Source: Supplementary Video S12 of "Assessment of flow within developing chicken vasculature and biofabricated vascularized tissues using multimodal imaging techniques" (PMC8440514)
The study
The authors use laser speckle contrast imaging (LSCI) and other optical methods to map flow in chick embryo vessels and in engineered tissues. LSCI estimates perfusion from the blurring of a laser speckle pattern by moving scatterers.

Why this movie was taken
It is a proof-of-concept test of LSCI on engineered muscle. Fibrin gels with mouse C2C12 myoblasts were cast around a 0.5 mm nylon wire, removed after 7 days to leave a channel. Top row: C2C12 cells only. Bottom row: C2C12 gel whose channel was also seeded with human endothelial cells (GFP-HUVECs) for 24 h. A scattering Intralipid-dye fluid is pumped through; set flow rate 10 µl/min. Left: perfusion maps (P est., arbitrary scale, blue low to red high, 0-6000; axes in mm). Right: P est. over time in the white squares i1, i2, i3 (presumably inlet, middle, outlet); vertical axes rescale and differ between rows. Each row has its own clock: 0-39.00 s top, 0-24.70 s bottom.

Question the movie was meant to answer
Where, and how strongly over time, is flow detected in each construct, and does it differ between them?

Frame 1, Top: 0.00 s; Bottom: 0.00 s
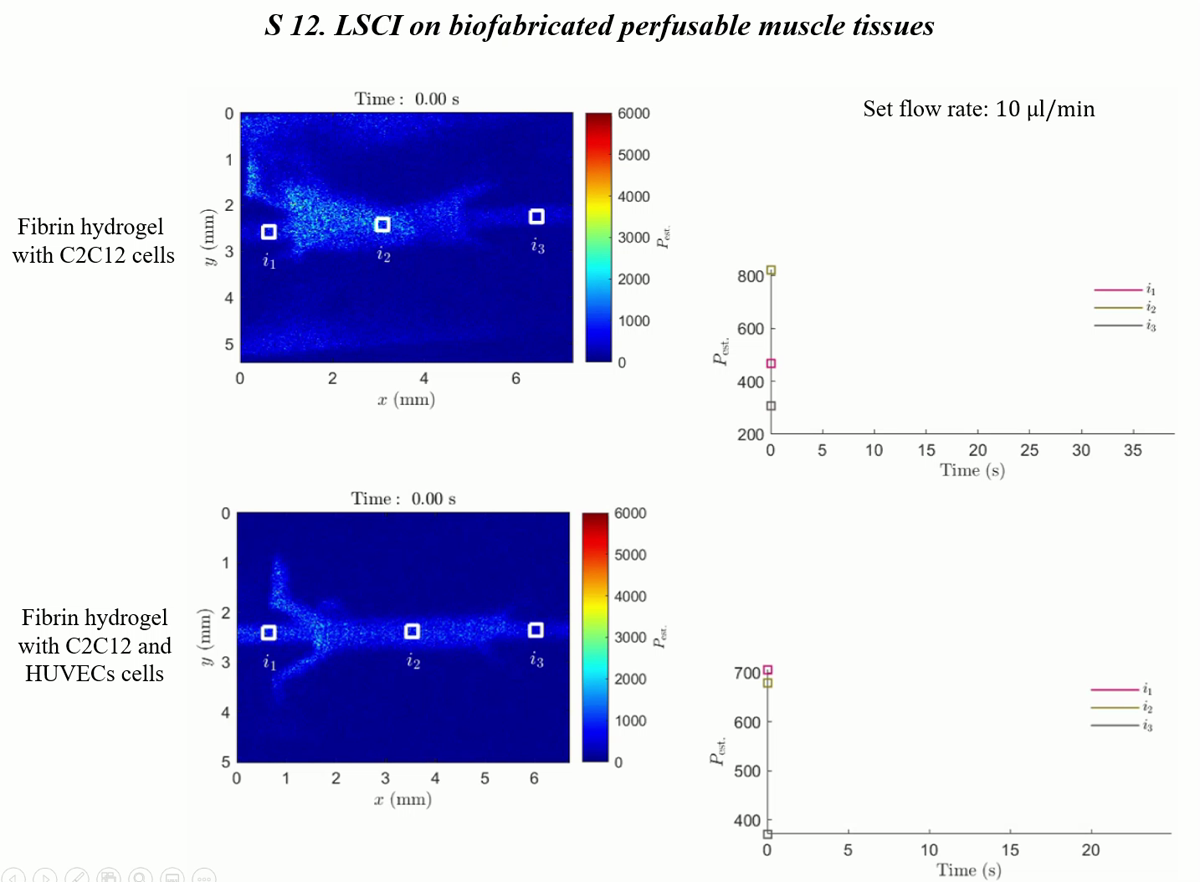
The system is a pair of engineered muscle tissues, each built to carry fluid through a single artificial vessel. In both, mouse C2C12 myoblasts sit in fibrin, a clot-like matrix they can pull on and remodel, around a channel left by a 0.5 mm wire. Thick muscle needs such a conduit because diffusion alone sustains engineered tissue only to about 200 µm (PMC10786677). In the second construct, HUVECs were seeded into the channel; endothelium normally lines vessels and limits leakage, but HUVECs in other hydrogel channels took about 3 days to become confluent (PMC13384786), so 24 h may give only a partial lining, and no cells are resolved here. At 10 µl/min, an open 0.5 mm channel would carry fluid at roughly 0.85 mm/s. The test is whether flow stays in the channel and reaches the outlet.

At time zero both constructs show only weak motion. In the C2C12-only gel, P est. is about 820 in the middle, 470 at i1 and 300 at i3, and the signal spreads across a flared body wider than the original channel. The HUVEC-seeded gel confines it to a band close to the wire's width, reading about 700, 680 and 370, with two oblique arms flanking the inlet; these are probably fluid-filled gaps where an inlet tube enters the gel. The flare could be a widened lumen, leaked fluid or scattering within the gel. Brownian motion of Intralipid also raises P est., so these values alone do not prove pumped flow.

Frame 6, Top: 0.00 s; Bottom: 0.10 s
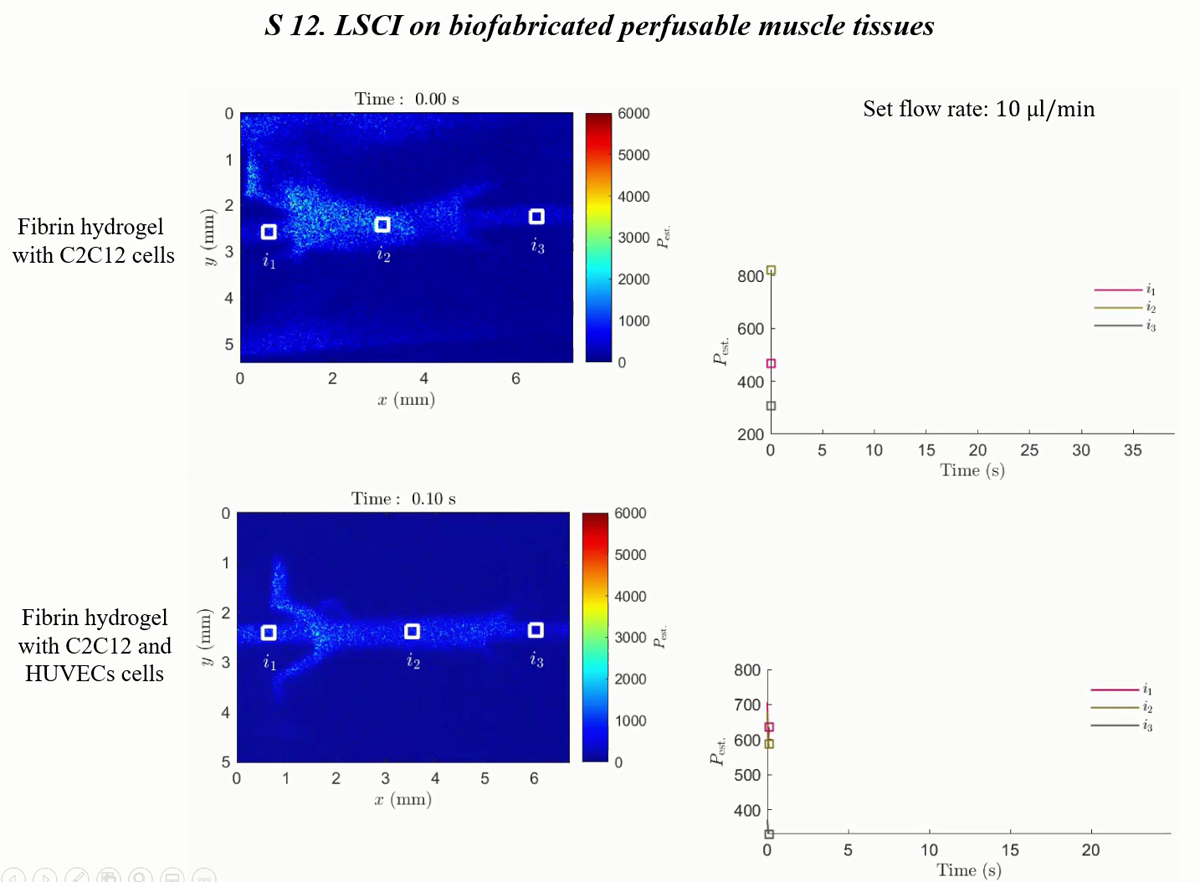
The HUVEC-seeded construct shows no clear change in flow over its first 0.1 s. P est. slips by about a tenth at all three sites together (i1 from about 700 to 635, i2 from 680 to 590, i3 from 370 to 330), while the signal keeps to the same band and two arms. At the expected 0.85 mm/s, fluid would advance less than 0.1 mm in this time, so a front moving through the channel could not explain a matching dip at sites millimetres apart. Pressure travels much faster, so a small pump pulse is possible, but frame-to-frame speckle noise is at least as likely. Endothelial cells and myoblasts could not remodel the channel this quickly.

The result looks like a baseline, probably Intralipid jiggling by Brownian motion with little or no added flow. The C2C12-only gel's clock has not advanced, so it adds nothing new.

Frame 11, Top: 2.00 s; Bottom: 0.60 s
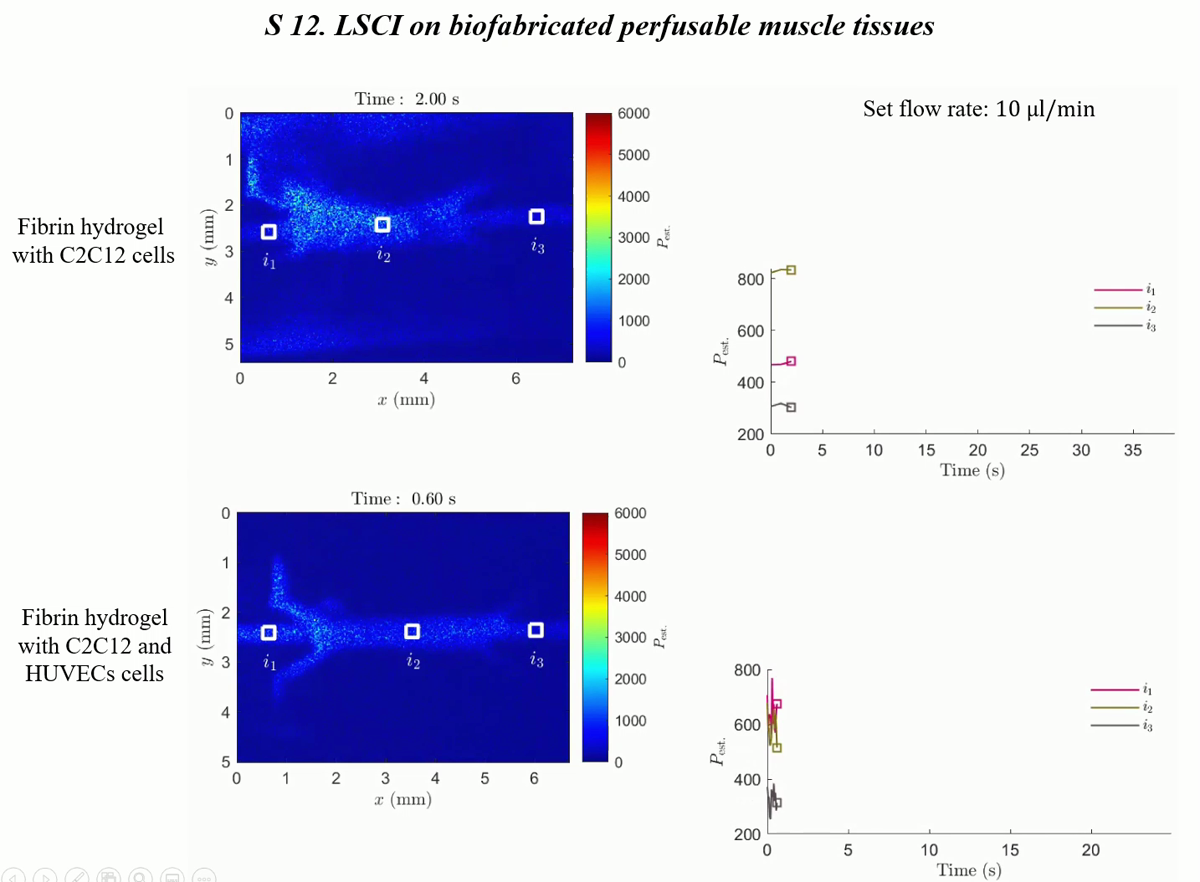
Neither construct shows an onset or change of flow yet; both remain near their starting levels. In the HUVEC-seeded channel, P est. jumps between about 570 and 770 at i1, 515 and 680 at i2, and 250 and 385 at i3 without a trend. In the last 0.1 s, i1 rises while i2 and i3 fall. In a fluid-filled channel, a pump pulse should speed flow along its whole length almost at once, so speckle noise at the inlet probably contributes, although half a second is too short to exclude small shared pulses farther along the lumen.

The C2C12-only gel is almost flat over its first 2 s, near 830 at i2, 480 at i1 and 300 at i3, and its flared region does not spread. That argues against fast leakage into the fibrin, though slow seepage would not show yet. Its smoother trace probably reflects coarser sampling or more averaging, rather than steadier flow without endothelium. Steady slow flow and Brownian motion alone still cannot be separated.

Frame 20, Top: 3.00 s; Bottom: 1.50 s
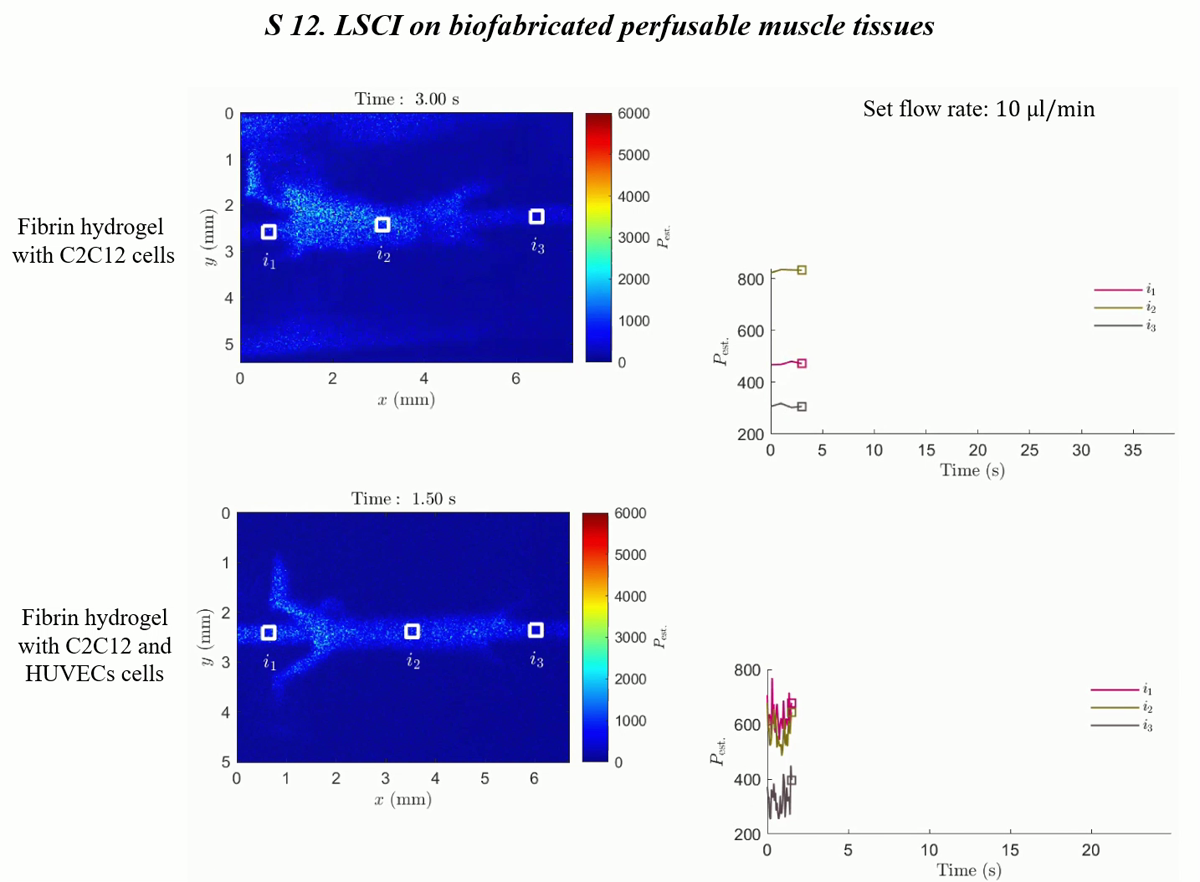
Neither construct shows a sustained onset of flow, and fluid distribution stays the same: the HUVEC-seeded gel keeps its signal in the narrow channel and arms, and the C2C12-only gel keeps its flared region. In the latter, P est. holds near 830 at i2, 475 at i1 and 305 at i3, so any perfusion or leakage is steady over 3 s. Its readings come 1 s apart, against 0.1 s or less for the HUVEC-seeded gel, so the difference in jitter is not evidence of an endothelial effect.

In the HUVEC-seeded channel, all three sites rise together twice, from 0.9 to 1.0 s and from 1.4 to 1.5 s, the latter to about 680, 645 and 395. The middle and outlet parts of the lumen follow each other most closely, while the surrounding gel stays level. Independent speckle noise should not link separate stretches of fluid, and vibration or a laser fluctuation should have lifted the gel too, so a small pressure pulsation in the filled lumen is the likelier cause. It stays within or near the earlier scatter, so it does not amount to perfusion.

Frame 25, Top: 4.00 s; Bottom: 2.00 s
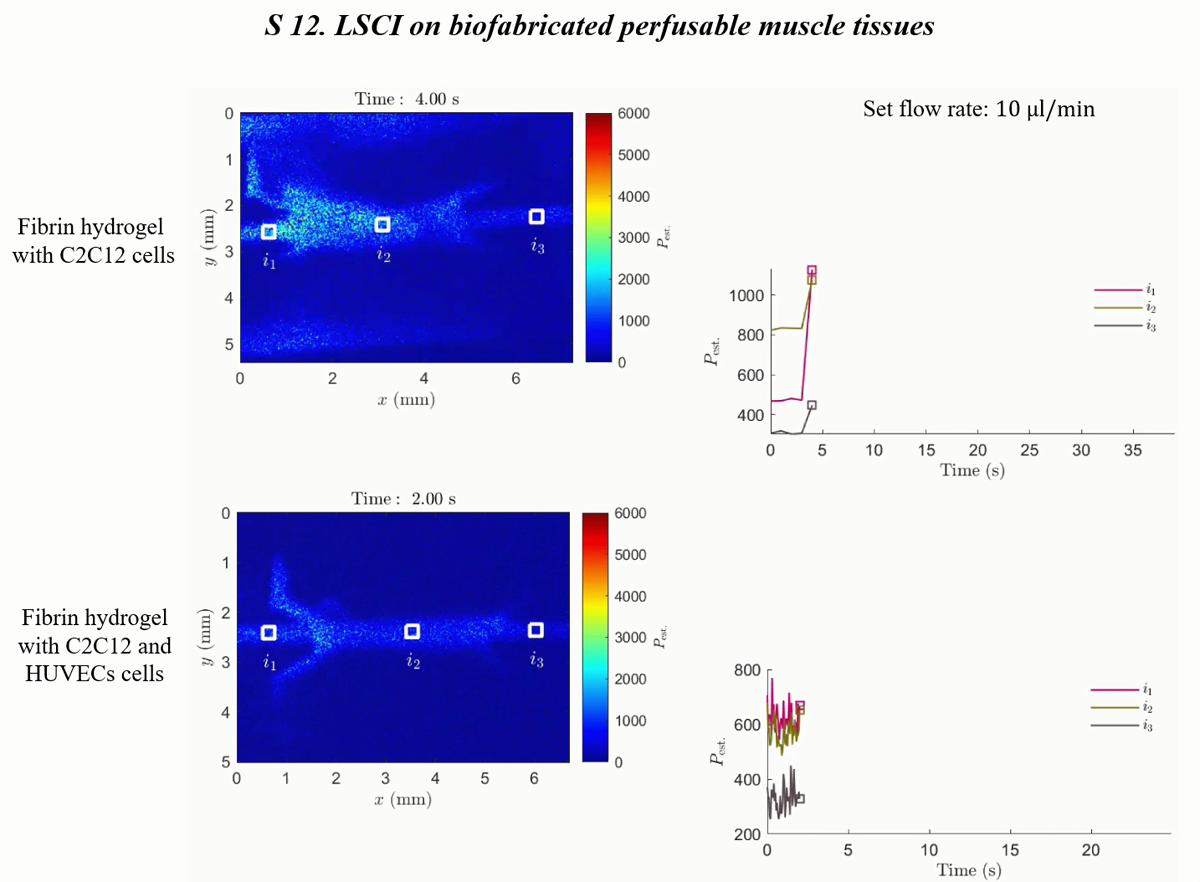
Pumped flow has probably started at the inlet of the C2C12-only construct, but its passage through the channel is not yet clear. Between 3 and 4 s, P est. jumps from about 475 to 1120 at i1, far beyond the earlier scatter, and a narrow stream, probably inside an inlet tube, now runs up to the flared body. The rises at i2 (830 to 1075) and i3 (305 to 445) are smaller, and gel well away from the channel rises by a similar 40-50%. Movement of tissue raises LSCI readings even in static material (PMC9755276), so the pump start may be shaking the whole gel and accounting for much of the downstream change.

At 0.85 mm/s fluid would travel less than 1 mm in this time, so any real flow at i3, nearly 6 mm from i1, would have to be pressure driving an already filled lumen. The earlier plateau looks mostly like Brownian background. The flare's outline does not expand, and one sample cannot show whether flow will last.

The HUVEC-seeded construct stays at baseline through 2 s, near 670, 655 and 330.

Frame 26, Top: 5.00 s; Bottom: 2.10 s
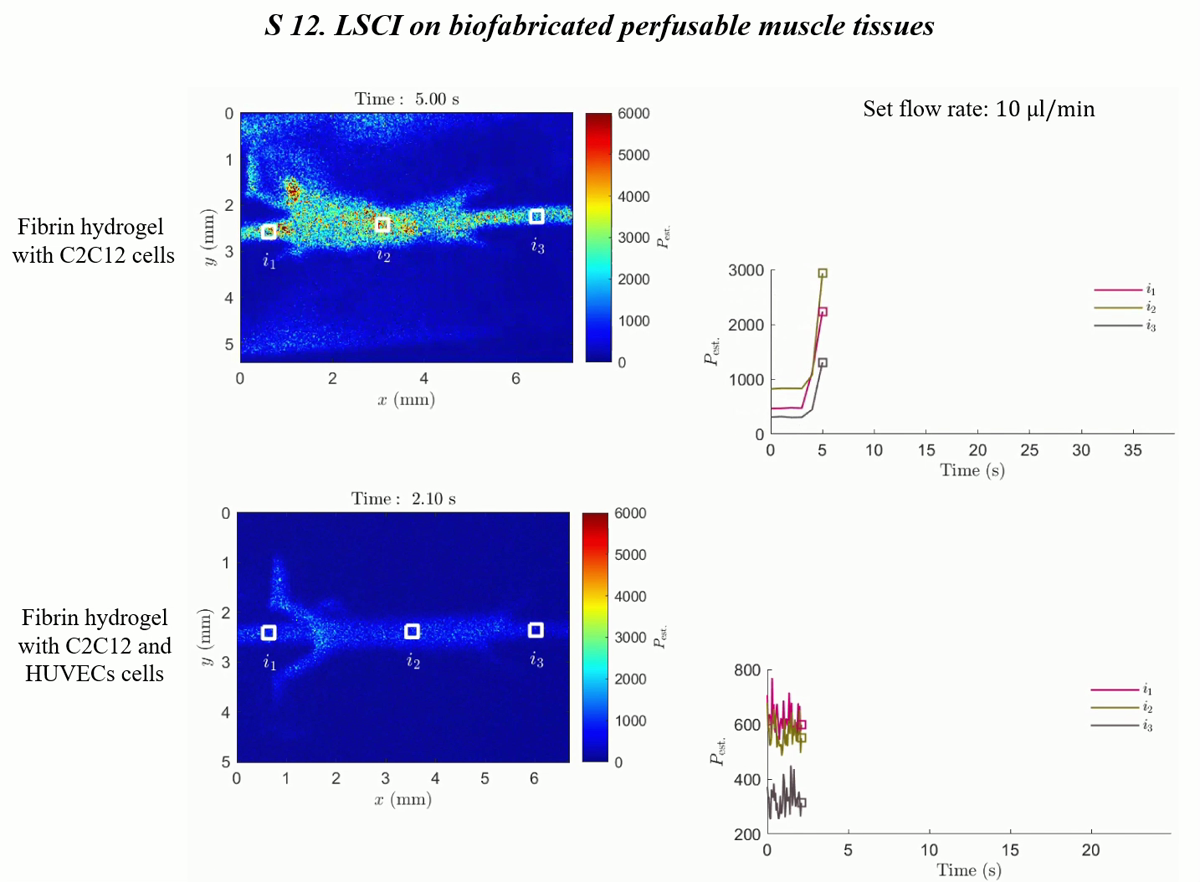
The C2C12-only construct now carries flow through to its outlet, and the flow is still building. In one second P est. climbs to about 2230 at i1, 2940 at i2 and 1300 at i3, and the narrow outlet stands out as a continuous stream. All three sites are now roughly 3.5 to 5 times their baselines within 2 s of the last quiet sample, when fluid at 0.85 mm/s would have moved less than 2 mm, so pressure driving one connected, already filled lumen fits well. The ramp probably reflects pump start-up, with soft tubing and fibrin taking up some of the first pressure.

The middle now exceeds the inlet: a fast core may cross the flare, or deeper scattering fluid may raise its reading. A new hotspot at the flare's shoulder beside the inlet could be a recirculating jet or a leak into a gel defect. Gel on both sides of the channel reads about 1.5 to 2 times its resting level, so bulk motion probably inflates every site, but the lumen's rise is much larger than that.

The HUVEC-seeded construct remains at baseline, near 600, 550 and 315.

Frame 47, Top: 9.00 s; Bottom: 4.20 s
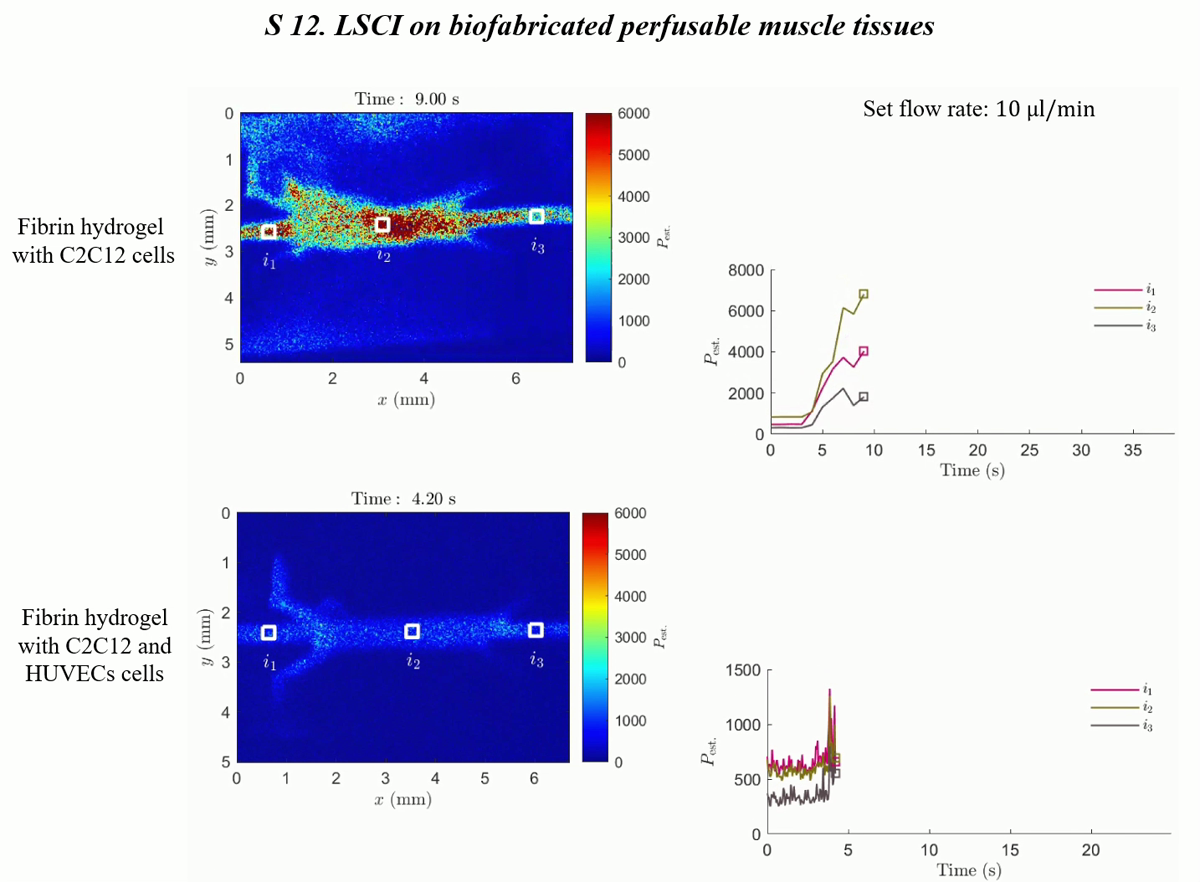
The C2C12-only construct is now driven through its whole lumen, but flow climbs unevenly. P est. rises to about 3700, 6100 and 2200 (i1, i2, i3) by 7 s, dips at all three sites at 8 s, most steeply at the outlet, then reaches roughly 4050, 6850 and 1800. The shared dip fits an uneven pump; syringe pumps, if one was used, respond slowly and oscillate (PMC10007838). The upper gel margin dips as well, so motion probably contributes. The highest readings lie at and just past i2, where the flare tapers, so fluid probably speeds up there; depth and scattering may also raise the reading. The shoulder hotspot peaks at 6 s and then fades into the flare, whose outline stays put, weakening the idea of a spreading leak.

The HUVEC-seeded construct shows its first activity beyond the noise: a slight inlet rise to about 850 near 3.1 s, then bursts near 3.9 s that reach about 1300 at i1 and i2. These drop to 650-700, while i3 stays raised near 550 and the outlet mouth near twice its baseline. Pump start-up pulses are likely, although the gel also brightens faintly with the bursts and sustained flow is not yet established.

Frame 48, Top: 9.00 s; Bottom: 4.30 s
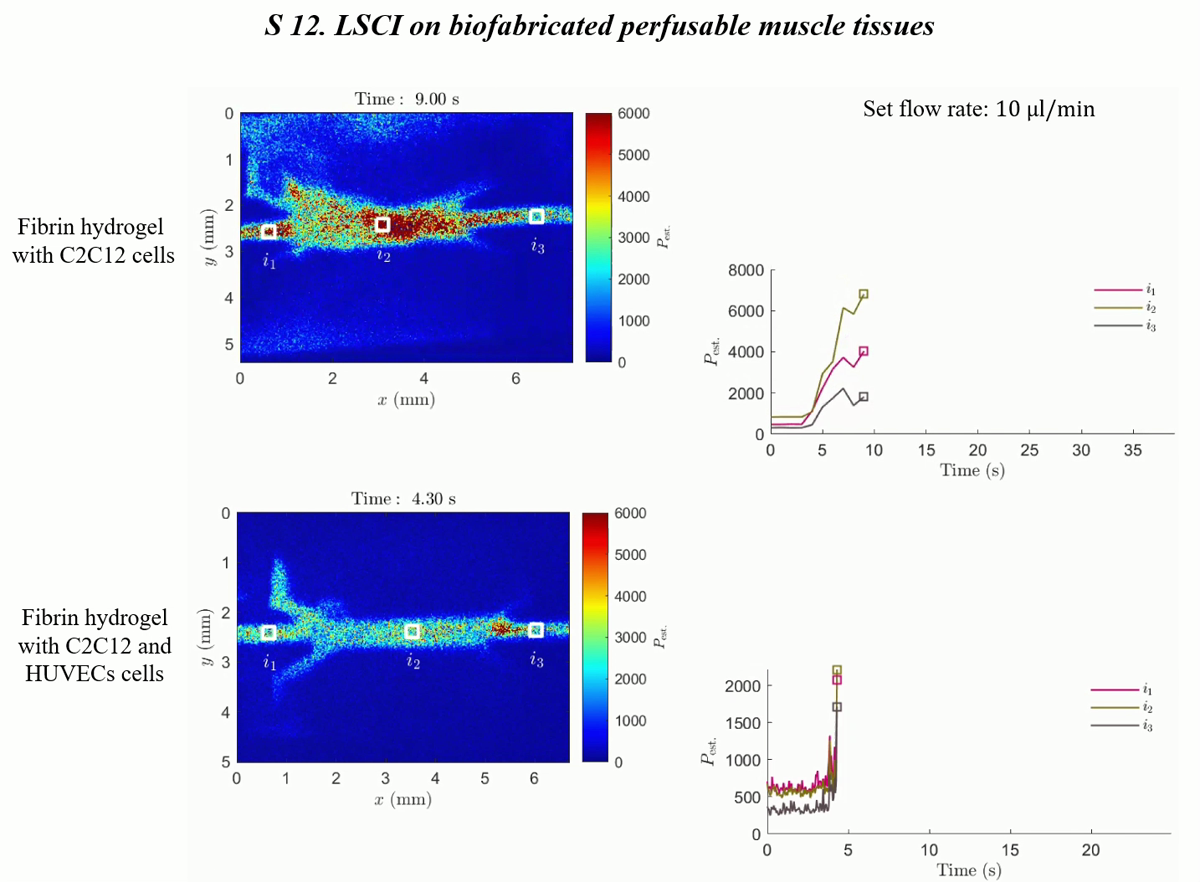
The HUVEC-seeded construct now responds along its whole lumen, in its strongest surge so far. Within 0.1 s P est. roughly triples, to about 2080 at i1, 2200 at i2 and 1700 at i3, or 3.5 to 5 times baseline. Fluid at 0.85 mm/s would move less than 0.1 mm in that time, so only pressure could set an already filled, connected channel moving this fast. The surrounding gel stays far dimmer than the lumen but also roughly triples in the same sample, so part of the surge is probably a jolt to the whole construct as the pump takes hold. One sample cannot show whether flow lasts, as the earlier bursts fell back.

The brightest spot lies just before i3, where the wide channel narrows into the outlet; fluid probably speeds up there, though a partial obstruction could also form a jet. Both arms beside the inlet brighten, the upper more. They hold mobile fluid, but because the gel brightens too, this does not show that flow enters them. Confinement could reflect an endothelial barrier, but channel shape alone could explain it. The C2C12-only clock has not advanced.

